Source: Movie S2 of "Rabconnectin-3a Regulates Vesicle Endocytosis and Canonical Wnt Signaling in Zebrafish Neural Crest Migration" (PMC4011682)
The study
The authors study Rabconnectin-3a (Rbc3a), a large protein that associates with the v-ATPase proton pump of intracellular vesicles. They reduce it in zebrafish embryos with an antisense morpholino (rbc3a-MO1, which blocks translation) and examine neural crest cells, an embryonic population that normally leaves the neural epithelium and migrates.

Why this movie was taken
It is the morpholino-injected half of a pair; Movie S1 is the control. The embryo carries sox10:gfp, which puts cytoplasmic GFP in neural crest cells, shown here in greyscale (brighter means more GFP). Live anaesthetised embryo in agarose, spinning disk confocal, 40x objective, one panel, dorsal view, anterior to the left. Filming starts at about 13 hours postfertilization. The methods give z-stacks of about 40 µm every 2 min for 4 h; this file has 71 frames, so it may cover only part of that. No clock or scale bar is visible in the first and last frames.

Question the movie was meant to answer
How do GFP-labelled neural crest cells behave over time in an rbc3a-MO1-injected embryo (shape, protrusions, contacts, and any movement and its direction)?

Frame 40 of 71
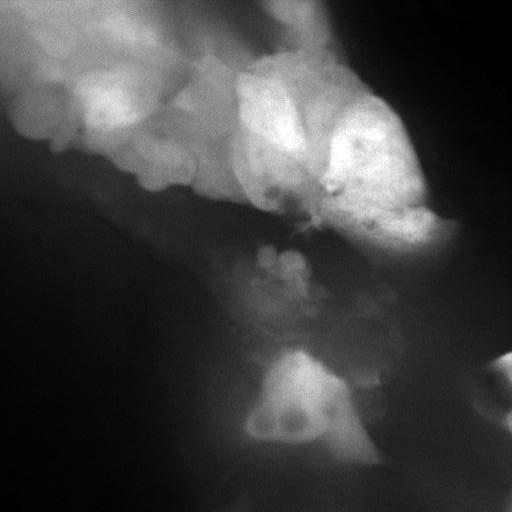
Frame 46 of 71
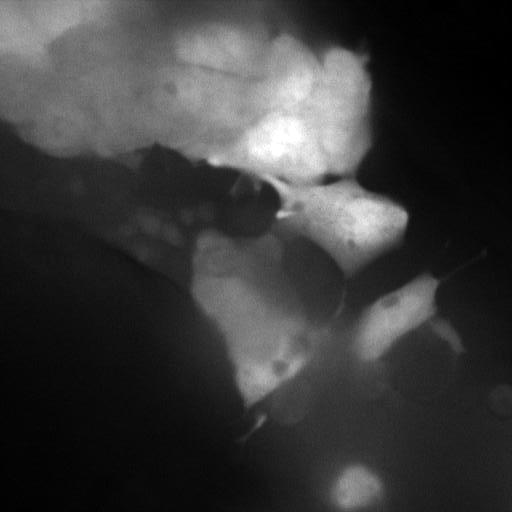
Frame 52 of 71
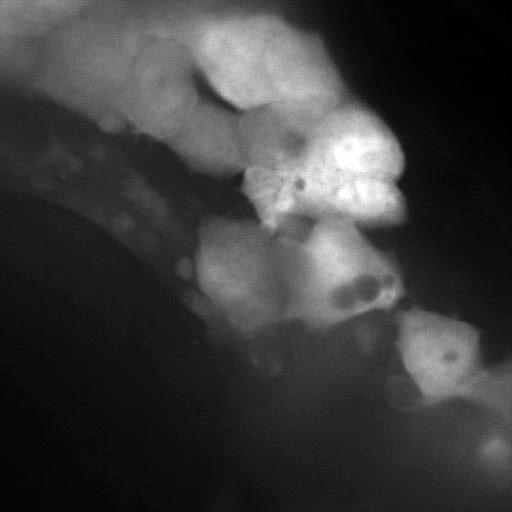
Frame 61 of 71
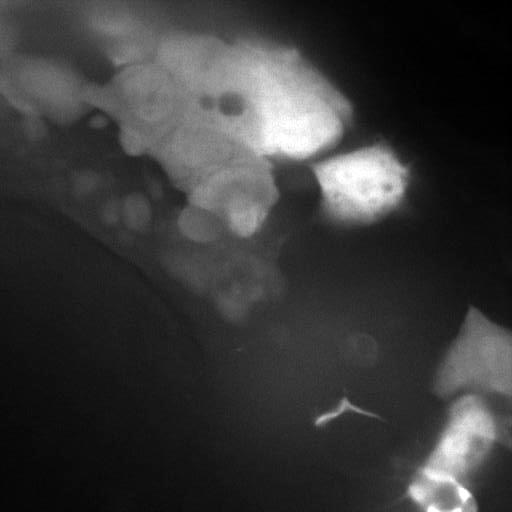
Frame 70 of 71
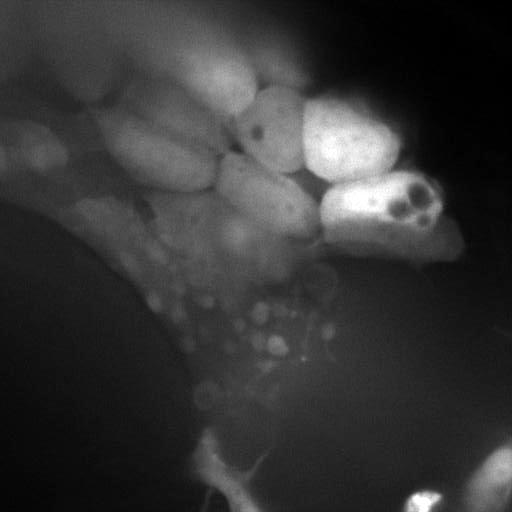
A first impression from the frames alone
Two gap cells touch and then move apart in different directions, like contact inhibition of locomotion. Seen: the spindle/kite cell meets the vacuolated cell around frames 43-51. Afterwards the two separate: the vacuolated cell goes toward the larger group and the kite cell goes posteriorly, ending about a cell length from its frame-46 position. A single small dark spot recurs inside the kite cell and supports its identity. The divergence cannot be simple translation of the field. Established: migratory crest cells often part after collision, while premigratory ones stay together. Inference: contact repulsion may still work in loose morphant cells, so the failure could be specific to cells still in the group.

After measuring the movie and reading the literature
Two crest cells part, probably without repulsion
In one Rabconnectin-3a-depleted zebrafish embryo, one pair of loose neural crest cells touches and then parts, but at the split one cell is joining a larger group while the other hardly moves, so this single event does not show that the cells repel each other.

The tests that would settle this, contact in three dimensions and scored collisions in both genotypes, cannot be run on this file. What remains is one pair of cells in one Rabconnectin-3a-depleted embryo.

Two bright neural crest cells lie in the gap between the large dorsal group and more posterior cells. One holds dark vacuoles, the other a single dark spot, so each can be followed. They do touch and they do part; that much of the first reading is right.

The sequence differs. The cells already abut at frames 38-43, show a partial gap at 46-47 and abut again at 48-51, about 26 minutes in all at 2 minutes a frame. During the last contact the vacuolated cell advances towards the kite cell, and their markers come closer, 84 to 72 px. A cell being repelled should back away.

At the split, frames 51-54, the kite cell is nearly motionless (about 2 px net). The vacuolated cell leaves, 33 px anteriorly and 73 px medially. Two of two group markers move the same way, by 44 and 19 px medially, and a patch on the group cell by 23. So the group's motion explains a quarter to three fifths of the departure, less than one marker alone suggested; the rest is the cell's own or a local pull. It ends against the group. Whole-frame drift is too small. The kite cell moved fastest while still in contact, stalled at release and moved posteriorly later, beside a neighbour that had reached it by frames 49-52.

The best explanation, an inference at about even odds, is that a contact breaks as each cell settles with a different neighbour. Contact inhibition is not excluded: the kite cell had pointed processes away from its partner, and much of the retreat is not shared with the group. But the processes preceded the last contact, and both cells stayed beside other crest cells afterwards. Independent wandering is equally hard to exclude. No cause was tested.

The control movie offered no comparable isolated pair. 

Fig S5 shows these two cells, uncoloured, just before they part, but tracks three group cells. The text reports slower, less directional motion and, in the passages read, nothing on repulsion; Figs 6 and S9 show reduced N-cadherin. Scored crest collisions, with a zebrafish example, are in PMC4552721. This is an ordinary, ambiguous parting; preserved repulsion in loose morphant cells is not supported.

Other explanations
1) Genuine contact inhibition of locomotion (CIL). For: kite cell has posterior points or filopodia on the side away from contact at f45-50; most of the vacuolated cell's retreat is not explained by group motion. Against: the processes and posterior motion precede the f48-51 contact; no immediate retreat in a long contact; the vacuolated cell advances for three frames; the kite cell stalls at release; both cells then remain beside other crest cells. About 0.18. 
2) Chance encounter of two independently moving cells. For: n=1 and low persistence of morphant cells in Fig S5N. Against: nothing decisive. About 0.22. 
3) Focal-plane effect. For: gaps of 0, 22, 3, 0 px across f45-48 and visible focus changes. Against: final separation is stable for many frames. About 0.10. 
4) Whole-field drift: rejected by a check and the unequal displacements in a check.

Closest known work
Nearest: PMC4552721 (opened in part): nearly 80% of migratory (n=132) vs 40% of premigratory (n=98) Xenopus crest collisions show CIL, premigratory contacts last longer, and a zebrafish in vivo collision shows protrusions repolarising before contact breaks. Same: crest pair contact then separation, also in zebrafish in vivo. Differs: scored collisions, no Rbc3a. What is left as new here is only one unscored, ambiguous parting in a Rbc3a morphant. 
PMC6113226 (opened in part): loss of TBC1d24, a Rab35 regulator, lengthens contacts and reduces CIL through E-cadherin; same theme of trafficking and CIL, different gene, ex vivo. 
PMC5536867, PMC5988567, PMC3877381 (abstracts only): PDGF/N-cadherin, Src/FAK and cadherin-11 in crest CIL. 
PMC4011682 (source, opened): same movie, parting not described. Searches in checks showed no report of CIL tested in Rbc3a-depleted crest.

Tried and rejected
Whole-frame drift by phase correlation: too small. Patch matching: left-group patch unreliable (tens of px, correlation to 0.44) and not used; bright-cell patch usable at f51-54. First claim that 'about 60%' of the medial motion is shared with the group rested on one spot; a second marker gave about 26%, so the claim was narrowed and its probability lowered. Threshold gap at f54-55 discarded. Sought control isolated collisions in S1: the dark slit at f48-61 is in a packed sheet and not comparable. Other loose-cell touches in S2 f1-32: cells cannot be followed securely enough to score.

